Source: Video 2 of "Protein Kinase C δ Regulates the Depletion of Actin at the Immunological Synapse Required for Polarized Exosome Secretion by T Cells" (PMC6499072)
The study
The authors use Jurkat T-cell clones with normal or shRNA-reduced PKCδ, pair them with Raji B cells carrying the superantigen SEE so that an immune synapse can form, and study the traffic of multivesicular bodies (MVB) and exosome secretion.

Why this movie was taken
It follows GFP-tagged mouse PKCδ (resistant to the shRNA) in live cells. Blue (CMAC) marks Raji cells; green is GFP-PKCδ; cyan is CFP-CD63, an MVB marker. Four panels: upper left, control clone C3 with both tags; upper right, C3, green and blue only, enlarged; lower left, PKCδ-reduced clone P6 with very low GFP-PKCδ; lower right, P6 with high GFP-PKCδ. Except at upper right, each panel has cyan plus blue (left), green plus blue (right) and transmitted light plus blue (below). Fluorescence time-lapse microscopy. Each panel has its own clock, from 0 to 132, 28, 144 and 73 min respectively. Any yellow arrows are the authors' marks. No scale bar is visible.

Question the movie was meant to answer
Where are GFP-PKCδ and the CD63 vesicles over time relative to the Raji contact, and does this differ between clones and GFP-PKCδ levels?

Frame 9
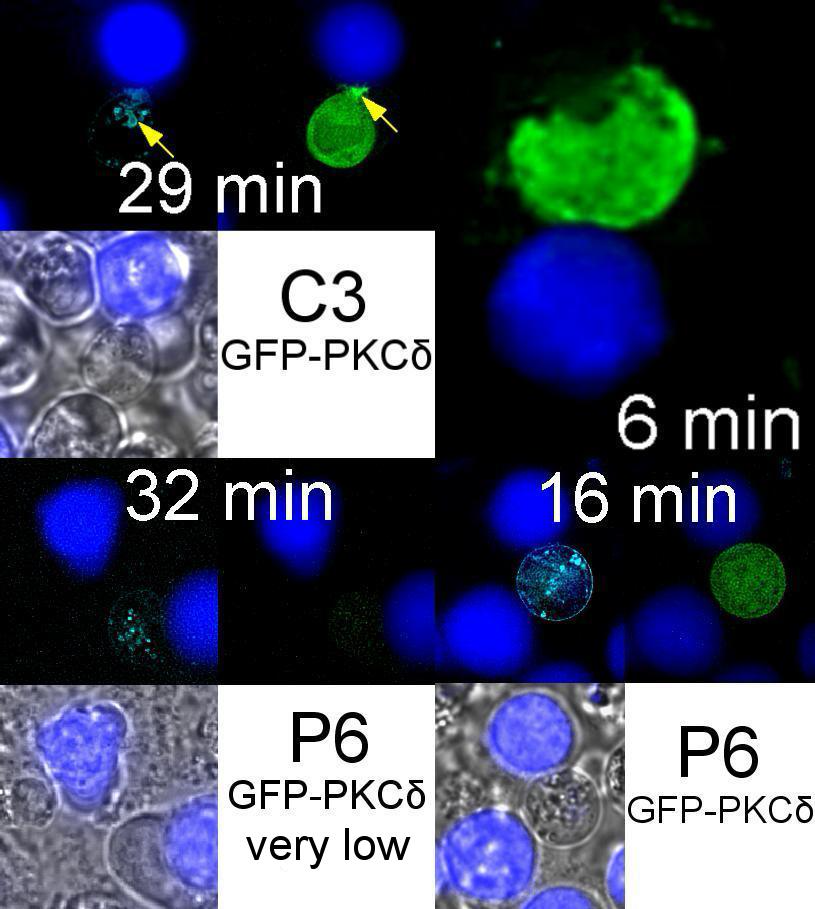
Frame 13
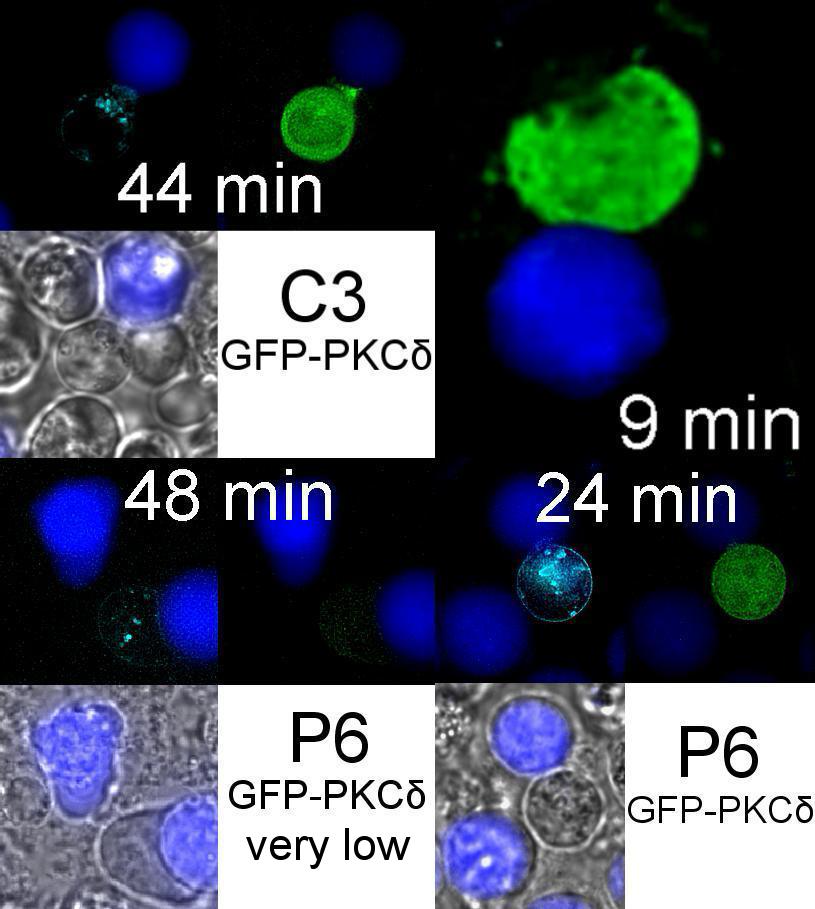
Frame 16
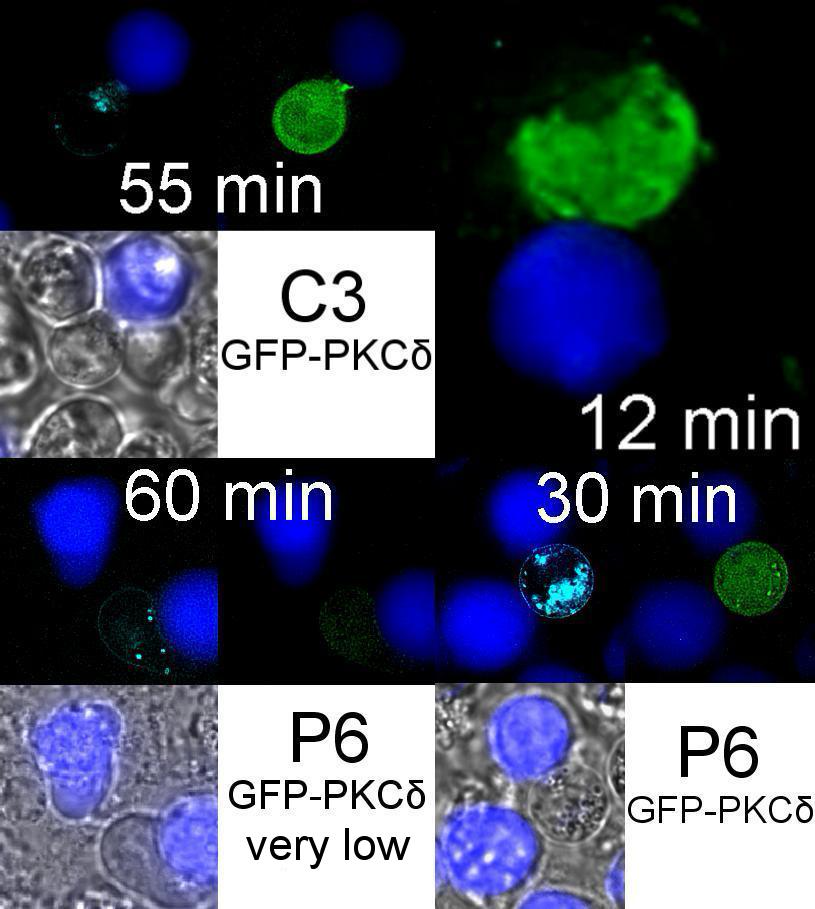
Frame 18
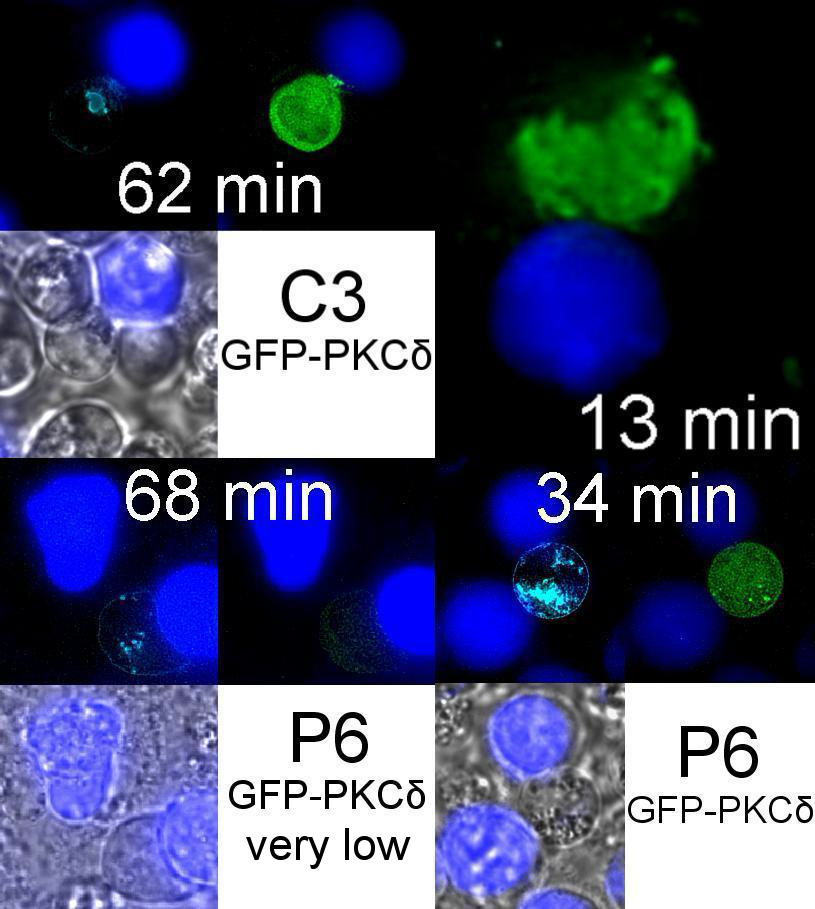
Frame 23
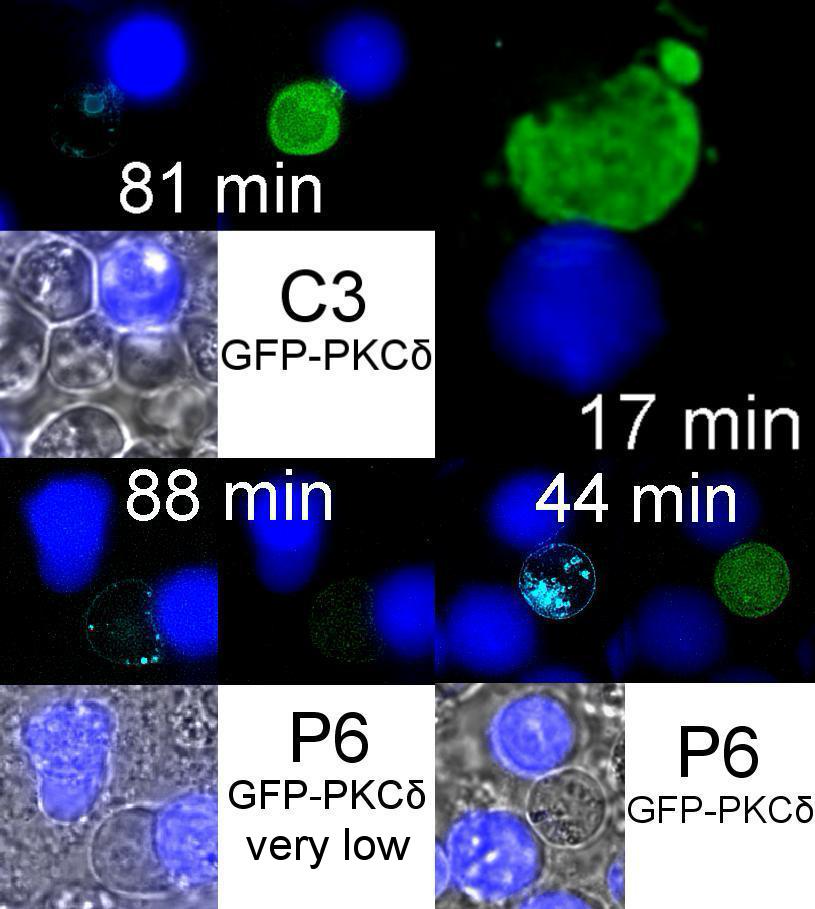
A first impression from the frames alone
A displaced T cell keeps a PKCδ-marked tether and polarised CD63 vesicles. Frames: by 36 to 44 min an unlabelled cell occupies the Raji face where the body of the C3 cell had been. The C3 cell stays linked by a thin neck whose tip is GFP-PKCδ-bright, and CD63 vesicles remain at the neck base. PKCδ at the tip fades to about the cytoplasmic level by 99 min and the neck later gives way to fine projections, yet CD63 stays on that side. Inference: a very small contact may be enough to maintain organelle polarity, and polarity may outlast strong PKCδ recruitment (memory held by the centrosome or microtubules). Competition between cells for one presenting cell could be the mechanical cause.

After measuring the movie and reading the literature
Vesicles keep facing a T cell's shrinking contact
In one filmed T cell, the link to its partner cell shrank from a bright stalk to fine threads after the cell swung aside, yet its CD63 vesicles stayed on that side while drifting inwards; this fits known synapse behaviour and does not show a memory of polarity.

A T cell that meets an antigen-presenting cell turns its secretory organelles towards the contact. The first reader saw one control cell moved off its Raji partner yet joined by a thin PKCδ-bright neck, with CD63 vesicles beside it, and proposed that a tiny contact, or a stored memory, maintains polarity.

The tests this claim needs could not be run: contact area in 3D, centrosome position, signalling in the neck, and CD63 behaviour after a clean break are not in the movie. What follows describes one cell.

The picture is largely real. The direction to the Raji swings from 93 degrees (frame 8) to about 45-50 (frames 14-17) and stays. An unlabelled cell fills the vacated place. A stalk peaks at 1.6 times cytoplasmic GFP until frame 17, reaches about 1 near frames 21-24, earlier than the reader's 99 min, and ends at 0.74. Most CD63 signal lies within 45 degrees of the Raji direction in 29 of 29 frames.

Two corrections matter. The focal plane jumps between frames 8 and 9, just when the neck and the incoming cell appear, so neither the neck's onset nor competition as a cause can be judged. And polarity is not simply kept: the CD63 offset falls from about 0.43 to 0.27 of the cell radius, at five thresholds and without loss of edge sharpness. Fine projections remain to the end, so no contact-free period tests memory. PKCδ fading does not show that signalling stopped: the authors could not detect its recruitment to the synaptic membrane in another movie.

Evidence against a general rule: none of five other movies repeats the stalk. In Video 8 CD63 keeps its direction while contact actin fades, but does not retreat (rho 0.26, p 0.17). Total stalk GFP also falls less clearly than its peak (rho -0.44).

The paper prints this cell at 29, 40 and 59 min in Figure 5C, arrows on stalk and vesicles, to note temporal segregation of PKCδ and MVB. Its counts show similar MVB polarisation at 1 and 2 h and at 4 and 15 h in control C9, so lasting polarity is ordinary here. A review already states that a micron-sized stimulated zone reorients the centrosome.

Conclusion: a displaced cell with a shrinking but probably persisting contact, about 65% likely; broader out-of-plane contact 20%; memory 5%; other 10%. A modest single-cell case of known behaviour.

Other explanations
1. Broader contact outside the focal plane (about 20%). For: focal jump at frame 9; the new cell first appears out of focus. Against: later in-plane sharpness is steady and the stalk has similar form over many frames. Not excluded without z-stacks.
2. Polarity memory outlasting signalling (about 5%). For: CD63 stays on that side after the bright stalk has gone. Against: projections still reach towards the Raji, no contact-free period exists, PKCδ is not a readout of receptor signalling, and the offset declines.
3. Other, including active re-polarisation or slow death-related change (about 10%). No evidence for or against beyond intact outline to frame 37.
Separate questions, not competing for the same probability:
4. Competition by the unlabelled cell as cause: it occupies the vacated place, but becomes visible in the same frame as the focal jump, so order cannot be set; its identity is unknown. Untested, 1 event.
5. Stalk brightness as volume or bleed-through rather than recruitment: against, peak 1.6 times cytoplasm in a thinner structure, with CD63 brightest elsewhere. For, the paper could not detect GFP-PKCδ recruitment to the synaptic membrane in Video 6, and a small protrusion there carries both GFP-PKCδ and PKD1. No free-GFP control. 
6. Chance CD63 position: against, 29 of 29 frames, although frames of one cell are not independent. In P6 very-low the offset is mostly small (0.03-0.47) and its direction wanders (rough segmentation).

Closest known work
Nearest: PMC3459186 (opened in passages). Same: a micron-sized zone of receptor stimulation reorients the centrosome through local DAG; PKCs act in establishing and maintaining polarity. It also says PKCδ, unlike other novel PKCs, is not recruited to the synapse. Differs: photoactivation on glass over minutes, no displaced cell or shrinking contact.
PMC6499072 (source, opened in passages): same cell and marks; polarised MVB for hours in populations; does not discuss displacement.
PMC5775504 (opened in passages): naive CD8 T cells stay over 3 h on stimulatory spots without a stable synapse; the passages show no organelle readout.
PMC5897431 (opened in passages): helper synapses last from 20-30 min to hours.
PMC4821290 (opened in passages): the signals that end a synapse are unclear.
PMC2791175 (not opened; abstract opening only): low- and high-avidity interactions both polarise the centrosome.
Left as new: only a single-cell description of direction kept while distance to the contact grows as the stalk fades. No paper with this was found in 9 title-and-abstract searches, which is weak evidence of absence.

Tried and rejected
Neck area and width: unstable because the core mask absorbs the stalk and arrows are masked. Cell gap: rejected, blue gain steps. GFP ratios in frames 1-8: rejected as baseline, focal jump. CD63 following the Raji direction within frames 9-37: not shown (rho 0.22, p 0.26); the Raji angle barely changes after frame 14. Total stalk GFP: weaker fall than the peak (rho -0.44). Inward retreat as a general rule: came out against in Video 8. Video 8 CD63 direction is positive, but 2 of the 31 frames 10-40 failed segmentation. P6 directions: rough, dim cell. By eye only: Video 1 P5 unpolarised despite contact; Video 5, CD63 near the right Raji at 97 min becomes more central by 121-128 min as the cell rounds up. Video 3 has no CD63. Micrometres not given: the Figure 5C bar would make this cell about 5 micrometres wide (inference).

